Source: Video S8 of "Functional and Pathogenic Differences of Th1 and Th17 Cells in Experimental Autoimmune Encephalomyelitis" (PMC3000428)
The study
The authors make Th1 and Th17 CD4+ T cell lines from 2D2 transgenic mice, whose T cell receptor recognises a peptide of the myelin protein MOG presented on MHC class II (I-Ab), and compare how the two types behave in a mouse model of CNS autoimmunity and in co-culture.

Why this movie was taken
It is the antibody-blocked arm of a co-culture test; a companion movie uses an isotype control antibody. The filmed cells are FT7.1, a mouse L cell fibroblast line overexpressing I-Ab and transduced with GFP (green, fills the cells). The T cells are not described as labelled. Three panels, left to right: FT7.1 cells only, + Th1 cells, + Th17 cells; all are marked anti-MHC class II (blocking antibody 2G9, 10 µg/ml). Co-cultures contained MOG 35-55 peptide (20 µg/ml). Fluorescent time-lapse, 10x for the matching figure; no scale bar visible. The text states imaging every 30 min for 48 h, but the file has 38 frames and its printed clock runs from 1 to 38 hrs, so about 1 h per frame.

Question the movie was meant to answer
With MHC class II blocked, what happens over time to the number, shape and coverage of the green fibroblasts in each panel, and do the panels differ?

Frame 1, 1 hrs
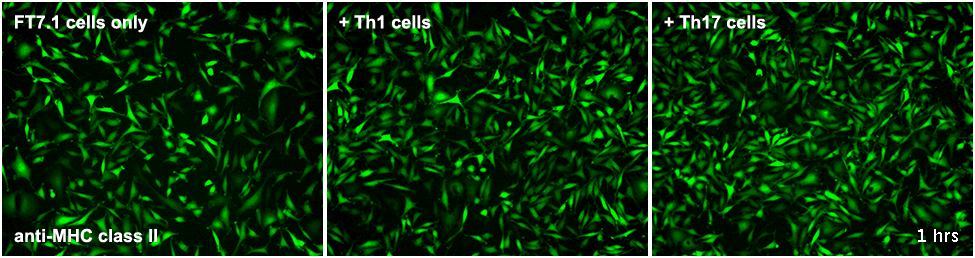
The FT7.1 fibroblasts serve here as surrogate antigen-presenting cells: their overexpressed I-Ab can hold MOG 35-55 on the surface, where the 2D2 receptor of a Th1 or Th17 cell can recognise it. Recognition normally triggers the T cell, which releases cytokines and may harm the presenting cell through contact-dependent killing or secreted factors. In this arm 2G9 should cover MHC class II and cut that conversation at its first step, so any damage that persists would have to come from incomplete blockade or from a route that does not need the receptor.

At 1 h the fibroblasts look healthy and adherent in all three cultures. Most are spindle-shaped or triangular with long tapering processes, a few are large and thinly spread, and only scattered cells are compact and bright, which could be dividing, loosely attached or dying. Their cytoplasmic GFP is retained, suggesting largely intact membranes. The T cells are unlabelled, so their contacts and activation can only be inferred from the fibroblasts.

The cultures do not start equal: fibroblasts alone are sparsest, with wide bare gaps, while those with Th17 cells are the most crowded. That probably reflects seeding or choice of field rather than a T cell effect, so each culture is best judged against its own start.

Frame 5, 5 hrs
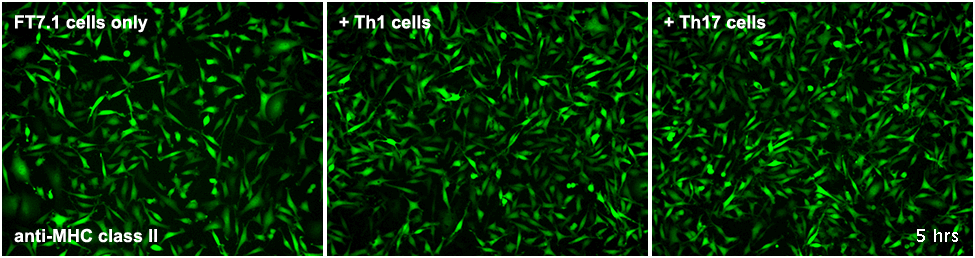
The fibroblasts mostly hold their ground over these four hours. No culture loses its layer, and most cells keep their GFP and remain attached, so there is no early mass killing with MHC class II covered. They are not static: hour by hour, neighbours slide past one another, stretch and change direction, as motile fibroblasts do.

The clearest shift is beside Th17 cells, where many fibroblasts become narrower and small bare gaps open between them, although the layer is still dense. A few round up into bright balls, and at 4 h one touching round pair looks like a cell that has just divided, so rounding need not mean death. The narrowing could reflect crowding, ordinary migration, or mild contraction caused by T cells or their cytokines.

Fibroblasts beside Th1 cells also look slightly more slender, while those alone change least. Their sparser start makes that difference weak evidence of a T cell effect.

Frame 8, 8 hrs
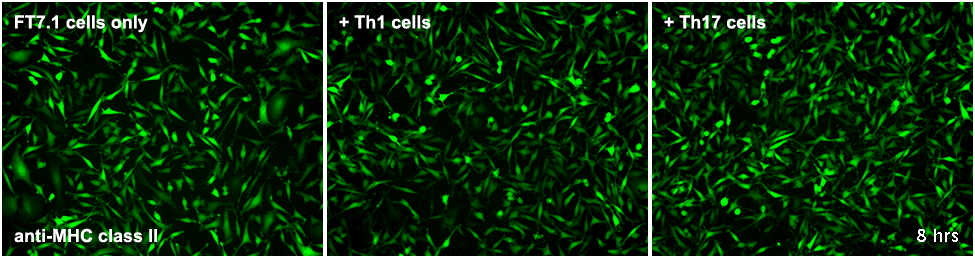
Fibroblasts beside both T cell types draw in their spread area without being lost. By 8 h, cover beside Th1 cells has fallen from about 54% of the field at the start to 44%, and beside Th17 cells from 62% to 52%, while fibroblasts alone hold at about 44%. Cell numbers in the two co-cultures barely change, so narrowing of attached cells explains the drop better than death, though dimmer thin edges would add to it. T cell contact, secreted factors or simple crowding could cause such contraction; recognition through MHC class II should be blocked.

Compact cells are a small, changing subset and do not clearly increase in any culture. Rounding gathers the GFP-filled cytoplasm into a thicker body, so brightness here need not mean more GFP. Some of this turnover is probably division: beside Th17 cells, a touching round pair at 5 h has given way within an hour to elongated cells, as re-attaching daughters would.

Beside Th1 cells, one fibroblast that is spread at 6 h becomes a compact, ragged body at 7 h and is lobed with small bright pieces beside it at 8 h. That looks more like blebbing and early death than division, but it is one cell among spread, GFP-filled neighbours, and there is no sign of widespread killing under blockade.

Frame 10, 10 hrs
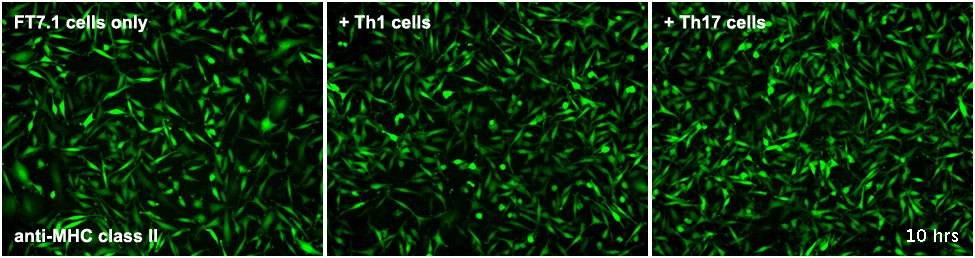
Fibroblasts beside both T cell types stop contracting: cover recovers slightly by 10 h, from about 44% to 47% with Th1 cells and from 52% to 56% with Th17 cells. A progressive injury would not be expected to pause like this, so the early narrowing was probably a limited response.

Much of the rounding beside Th17 cells reverses, which supports division. Two bright round fibroblasts there at 8 h are two-lobed or paired an hour later, and by 10 h elongated cells occupy at least one of those positions. That sequence fits mitotic rounding, cleavage and re-spreading, although hourly sampling in a crowded, motile layer cannot prove each lineage.

Beside Th1 cells, compact fibroblasts become slightly more common. The lobed cell that rounded at 7 h has small bright specks shed beside it at 9 h and is still a curved, compact body at 10 h. That is too long and too irregular for an ordinary mitosis, so this cell is probably blebbing or dying, while the fates of the others are unclear. Fibroblasts alone change little. All three layers persist under MHC class II blockade.

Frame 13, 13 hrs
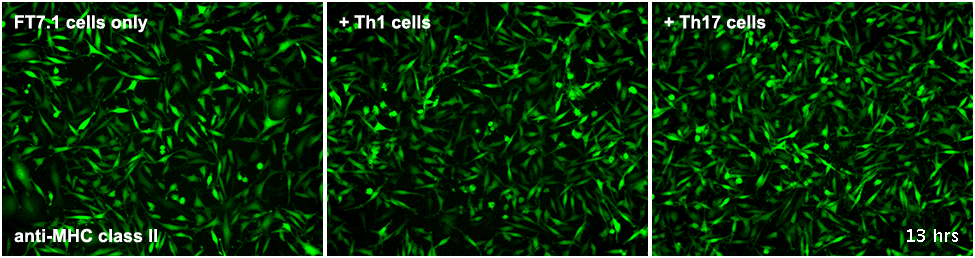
Rounding beside Th17 cells now seems to have more than one cause. Small touching round pairs at 13 h resemble newly divided daughters, but one compact fibroblast holds nearly the same place from 10 to 13 h without clearly re-spreading, longer than mitotic rounding usually lasts. It may be poorly attached or dying. The surrounding layer is still dense and spread.

Beside Th1 cells, some compact fibroblasts look lobed or clustered into small rounded pieces by 12–13 h, most clearly in one patch. That fits membrane blebbing and fragmentation in a dying minority, although packed daughter cells could look similar at this resolution. If it is death, the cause could be ordinary turnover, incomplete blockade or secreted factors.

Fibroblasts alone also form round pairs, including two at 11 h that are no longer pairs an hour later, although a compact cell remains at each place. New touching pairs appear by 13 h, so division probably continues without T cells, with some daughters slow to spread. No layer is collapsing.

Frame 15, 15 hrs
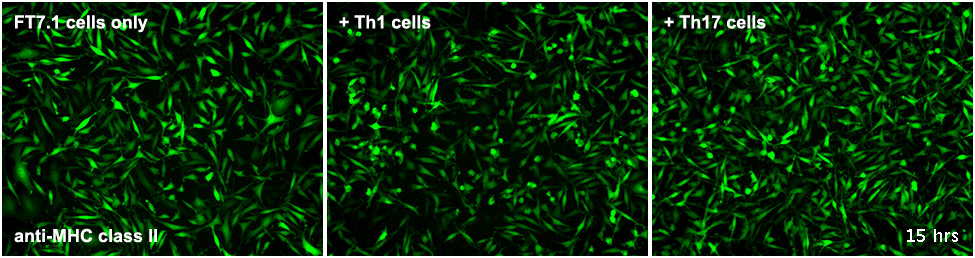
Fibroblasts beside Th1 cells are now diverging from the other two cultures. Compact bright cells build up there from 13 to 15 h, in lobed clusters and as scattered singles, while bare gaps widen between the spread cells. Because the number rises each hour, rounding is probably outpacing re-spreading, which favours weakened adhesion or early death in a growing minority over division alone. Most neighbours remain spread and GFP-filled. If Th1 cells are responsible, incomplete 2G9 blockade is one route. Another is secreted TNF or lymphotoxin, since TNF kills some other L cell lines, but neither factor is measured here.

Beside Th17 cells, rounding still comes and goes: small round pairs seen at 13 h are gone an hour later, and a lobed compact cell at 14 h is no longer there by 15 h, with spread cells nearby. Fibroblasts alone also round briefly, and their layer looks slightly fuller, consistent with continued division.

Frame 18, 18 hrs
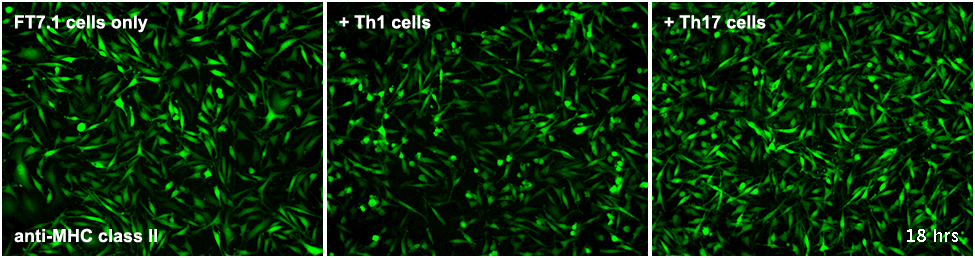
Fibroblasts beside Th1 cells keep losing ground even though rounding has levelled off. Compact cells stay about as numerous from 15 to 18 h, but cover slips from about 44% to 41% of the field and the bare gaps widen. Cells are therefore probably leaving the layer or contracting faster than division and re-spreading replace them. Fates are mixed: one cluster loosens into more elongated cells by 16 h, while a lobed cluster beside a bare area holds its place from 15 to 18 h without re-spreading, as blebbing or detached cells would.

Fibroblasts beside Th17 cells keep cycling through brief rounding while their layer stays dense, so division probably accounts for much of their turnover. A lobed compact cell at 15 h has given way to elongated cells an hour later, and touching round pairs at 17 h are no longer round by 18 h, as re-spreading daughters would be. Small bright specks between cells suggest a little death too, although fine cell processes could look similar.

Fibroblasts alone remain spread and well covered, with only occasional rounding.

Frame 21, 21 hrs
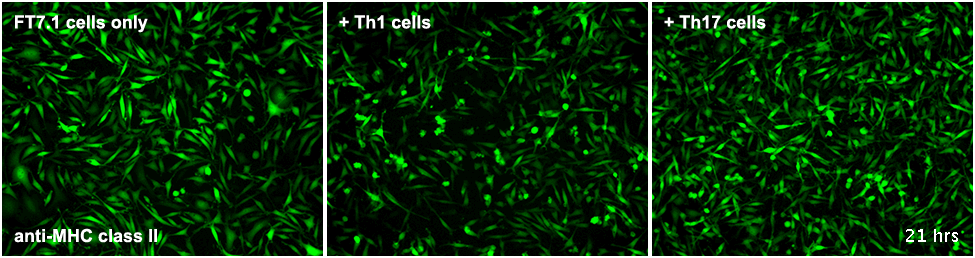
Fibroblasts beside Th17 cells round up in a local burst, and division alone may not explain it. Four compact cells group together at 19 h, become a lobed mass at 20 h and largely disperse by 21 h. By then, several neighbours that were elongated have drawn into compact bodies, including a touching pair. Synchronous divisions could do this, but rounding of adjacent cells also fits a local loss of adhesion or early death. Whether they re-spread should help decide. The surrounding layer stays dense.

Beside Th1 cells, a lobed cluster persists from 19 to 21 h at the edge of a wide bare area that does not close, which favours lasting detachment or death there over mitosis.

Fibroblasts alone remain well spread, yet one touching round pair lasts from 19 to 21 h and a bright spread cell becomes ragged by 21 h. Prolonged rounding therefore occurs without T cells, and this baseline weakens attributing individual compact cells to Th1 or Th17 action.

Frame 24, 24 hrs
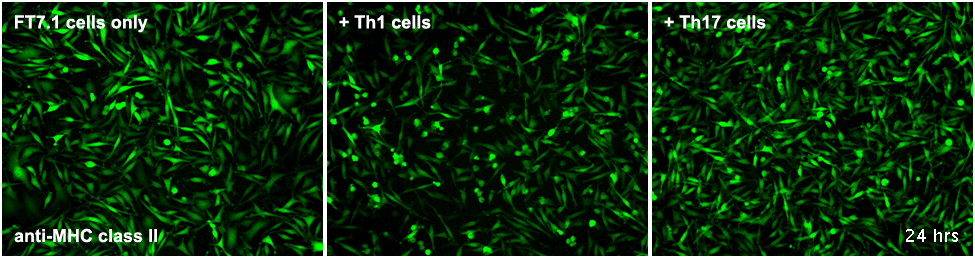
Fibroblasts beside Th17 cells largely recover from their local burst of rounding, but not every cell there does. The touching pair is gone by 22 h, and the compact neighbours lengthen over the next two hours until mostly elongated cells occupy that patch, which favours division or a temporary loss of adhesion for most of them. A large smooth ball stands among them at 24 h, its fate still open. Farther off, another fibroblast is a smooth ball at both 23 and 24 h, lying against a large spread neighbour. The layer stays dense.

Beside Th1 cells, compact fibroblasts remain as numerous as at 21 h, many as smooth singles or pairs. The lobed cluster by the bare area shrinks and sheds small pieces from 22 h, yet a compact remnant keeps its place to 24 h with no re-spreading, which still favours detachment or death. Cover there is level at about 38–39%, so loss has probably come into balance with division.

Fibroblasts alone form brief pairs at 23 h and a new compact group by 24 h within a well-covered layer. The pair that was already round at 19 h is still a compact cell with a small piece beside it, so occasional death or failed spreading needs no T cell.

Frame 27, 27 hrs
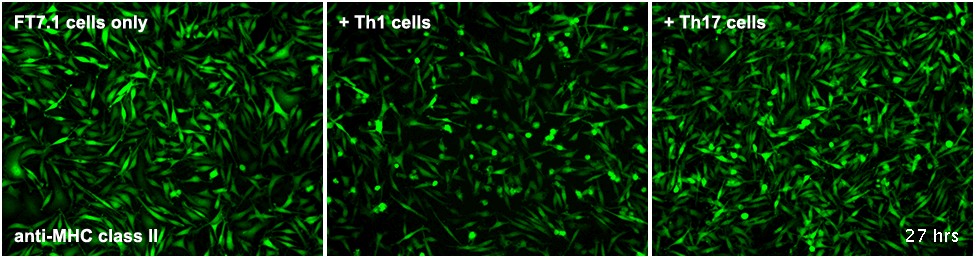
Beside Th17 cells, one fibroblast probably dies where the burst of rounding took place. The large smooth ball at 24 h is replaced within an hour by several small bright pieces, and a cluster of small rounded fragments remains there at 26–27 h. That fits apoptotic fragmentation far better than division, although elongated neighbours show that most of the patch survived. A second smooth ball, round since 23 h, is still round at 27 h, too long for an ordinary mitosis. Elsewhere a large smooth ball appears only at 27 h, as a cell entering mitosis could, and a lobed bright mass persists from 26 to 27 h beside an angular spread fibroblast that stays attached. The dense layer is not visibly thinned.

Beside Th1 cells, cover stops falling and holds at about 37–38% of the field. Compact fibroblasts are still numerous at 25–26 h and somewhat fewer at 27 h, with wide bare areas between slender, spread cells. Some compact cells probably re-spread; others may have detached or lost their GFP as their membranes failed. A level cover argues against a wave of killing that is still advancing.

Fibroblasts alone lose their compact group by 25 h to mainly elongated cells, favouring division or temporary rounding over death, and remain well covered.

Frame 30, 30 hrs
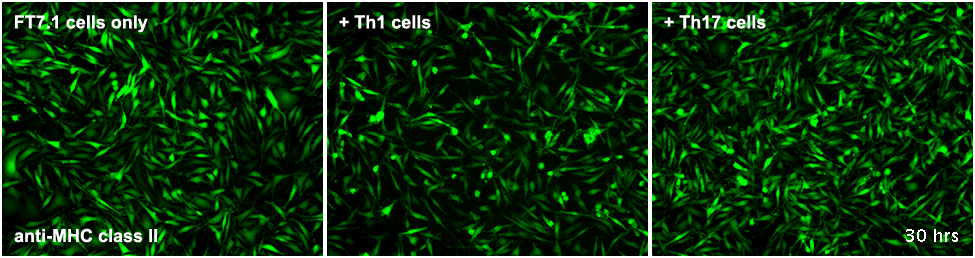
Fibroblasts beside Th1 cells begin to regain ground. Cover rises from about 38% of the field at 27 h to 43% at 30 h and the bare gaps shrink, as slender spread cells lengthen and bridge them. The number of separate cells hardly changes, so re-spreading probably contributes more than division so far. A new lobed, bumpy cluster forms by 30 h, so some cells still detach or die, and cover remains thinnest here.

Beside Th17 cells, fibroblasts keep dividing and rearranging within a dense layer, with a persistently rounded minority. The large smooth ball at 27 h is gone within an hour and a small touching round pair at 29 h lasts only that frame, as mitosis and re-spreading would predict. The angular fibroblast draws itself into a spindle over three hours, so it is attached and motile rather than dying. By contrast, the compact bright mass present since 26 h is still there, varying between angular, round and lobed. The fibroblast that rounded at 23 h is also still compact at 30 h. Both are long for one mitosis and favour poor adhesion, arrest or slow death, though successive cells could occupy the same spot.

Fibroblasts alone round briefly and stay well covered. No culture collapses under blockade.

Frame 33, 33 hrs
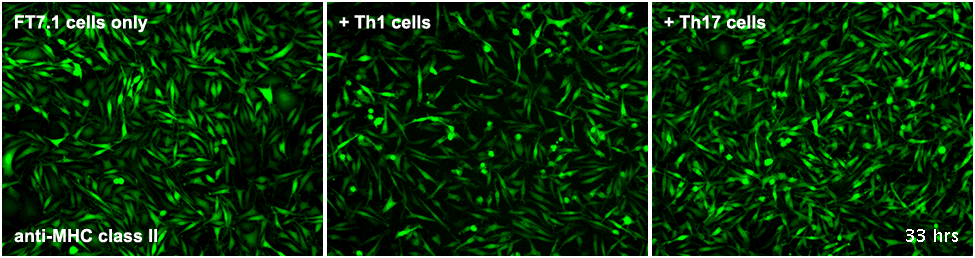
Fibroblasts alone give the clearest sequence consistent with division. One spread cell's neighbourhood gains a large smooth ball at 31 h, which becomes a lobed, paired group at 32 h and gives way to elongated cells by 33 h, as mitotic rounding, cleavage and re-spreading would. A second ball is gone within an hour. Another compact cell with short processes stays contracted throughout, so poor spreading also occurs without T cells. The layer remains well covered.

Beside Th1 cells, the lobed cluster seen at 30 h loosens at its edges but remains a bright clump with fine radiating processes. Near it, a compact cell breaks into small bright pieces by 32 h, with specks remaining at 33 h, which favours apoptotic fragmentation in a minority over division. Even so, the gaps keep closing slowly and cover reaches about 45%, so growth and re-spreading now outpace that death, whose cause is unresolved.

Beside Th17 cells, the compact mass present since 26 h lengthens from 31 h and is a narrow, attached cell by 33 h. It was therefore contracted but alive. The fibroblast that rounded at 23 h stays a smooth ball, so lasting rounding has more than one outcome in this dense, rearranging layer.

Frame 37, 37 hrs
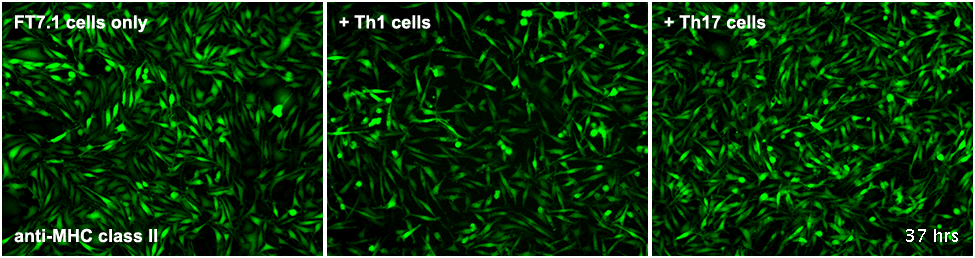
Fibroblasts alone continue to round and re-spread in ways that fit division without T cells. A touching round pair at 33 h is gone an hour later. A large, spread fibroblast gives way to a smooth ball with a thin trailing process at 34 h, probably a retraction fibre, and the ball is gone by 35 h. Rounding need not end in division, though: another fibroblast contracts by 35 h, turns angular, then puts out short processes by 37 h with no visible daughters, which suggests temporary loss of spreading.

Beside Th1 cells, slender fibroblasts still leave the widest gaps, but cover holds near 45–46% and scattered compact cells are fewer than through the middle of the recording. Compact groups persist or re-form in a few patches. A minority probably keeps dying or adhering poorly while the rest maintain the layer.

Beside Th17 cells, scattered rounding continues within dense cover, and the fibroblast that rounded at 23 h is still a ball at 37 h, so it has probably arrested, lost adhesion or died in place. Late in the recording, MHC class II blockade still coincides with survival of all three layers, but Th1 co-culture remains thinner than fibroblasts alone, despite its less sparse start.

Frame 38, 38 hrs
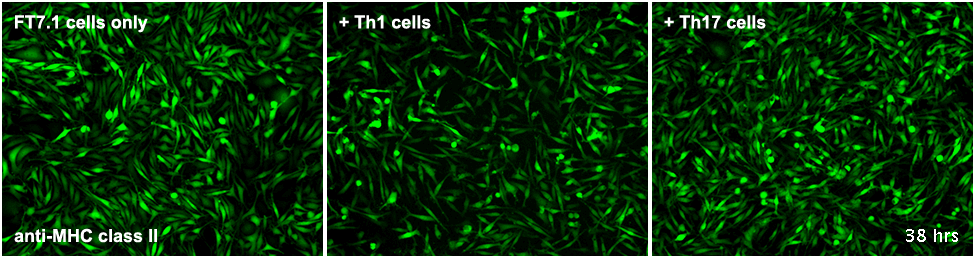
Fibroblasts alone are still rounding and re-spreading when the recording ends, so much of this turnover needs no T cell. A touching round pair and a pair of short, closely set cells at 37 h have both given way to elongated cells, as re-attaching daughters would. One of two neighbouring spindles has drawn into a compact body, and a two-lobed cell appears where a spindle lay. These could be entering or finishing division, but the movie stops before their fate shows. Another round cell persists, and the angular fibroblast stays attached without further spreading.

Beside Th1 cells, cover ends at about 47% of the field, still below its start of 54% but well above its low of about 38%. Gaps are narrower than at 21–27 h, though compact clusters remain. Beside Th17 cells, scattered round cells sit within cover as dense as at the start. The Th1 layer has therefore suffered a limited, partly reversed loss, perhaps from residual recognition; unequal seeding and one field per culture leave its cause uncertain. In the companion isotype-control recording, fibroblasts with Th1 cells fall to roughly a third of their starting cover and do not recover, so 2G9 most likely protects them by denying Th1 cells MHC class II.

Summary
FT7.1 fibroblasts act as surrogate antigen-presenting cells: I-Ab can show MOG 35-55 to the 2D2 receptor, and 2G9 should block that recognition. The T cells are unlabelled, so only the fibroblasts' responses are visible. Fibroblasts alone start sparse and fill in steadily, from about 42% of the field at 1 h to 61% at 38 h; round pairs giving way to elongated cells (for example 31–33 h) suggest that division drives this. Beside both T cell types, fibroblasts first narrow without being lost: cover falls by 8 h from 62% to 52% with Th17 cells and from 54% to 44% with Th1 cells. The Th17 layer then recovers to 63%, despite a local burst of rounding at 19–21 h that mostly reverses by 24 h, one cell that fragments there at 25 h and another that stays round from 23 to 38 h. Beside Th1 cells, compact and lobed fibroblasts build up from 13 to 15 h and stay common to about 26 h, while cover sinks to about 38%. From 27 h the compact cells become fewer and cover climbs back to 47%. At least one Th1-exposed cell appears to fragment at 32–33 h. Probably a minority dies or adheres poorly there while the rest re-spread and divide.

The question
The movie answers this for its own arm, and the companion isotype-control movie supplies the comparison. With MHC class II blocked, all three layers survive to 38 h but differ. Fibroblasts alone gain cover and remain mostly spindle-shaped (1, 21 and 38 h). Those with Th17 cells dip early and end as dense as they began. Those with Th1 cells become slender, lose about a third of their cover by 21–27 h, then regain about half of that loss; they end thinnest (21, 27 and 38 h), although they began denser than fibroblasts alone. With isotype control, fibroblasts beside Th1 cells fall from about 42% cover to 13% and stay there, while those with Th17 cells end close to their start. Blockade therefore appears to spare fibroblasts from most Th1 killing, and little Th17 killing occurs in either arm. Each culture is one field, starting densities differ, and cover depends partly on GFP brightness.

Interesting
1. Fibroblasts beside Th1 cells lose ground until about 26 h despite blockade, then partly recover. Residual recognition could kill a minority until it wanes; secreted factors such as TNF are another route, since TNF kills L929 cells at sub-nanogram doses (PMC5376478). In the same study's astrocyte movie, Th1 supernatant leaves the layer intact while Th1 cells thin it, which favours contact, though fibroblasts may differ. I am fairly sure of the dip and recovery and unsure of the cause. Omit peptide, raise the 2G9 dose, or add Th1-conditioned medium, while counting divisions and caspase-3/7 activation at matched density.

2. Fibroblasts narrow during the first 8 h with either T cell type, but not alone, and those with Th17 cells do so in the isotype arm too. Contraction that survives blockade probably does not need MHC class II, and could come from cytokines already present or from T cells settling among them. I am moderately sure. Add irrelevant T cells, conditioned medium or beads, and measure single-cell area.

3. Fibroblasts beside Th17 cells round up as neighbours at 19–21 h, and most re-spread, yet a ball in that patch breaks into fragments at 25 h. This could be clustered divisions with one failure, or local loss of adhesion at a T cell contact. I am moderately sure of the burst and of the fragmentation, less of the link between them. Image every few minutes with labelled T cells and a histone reporter.

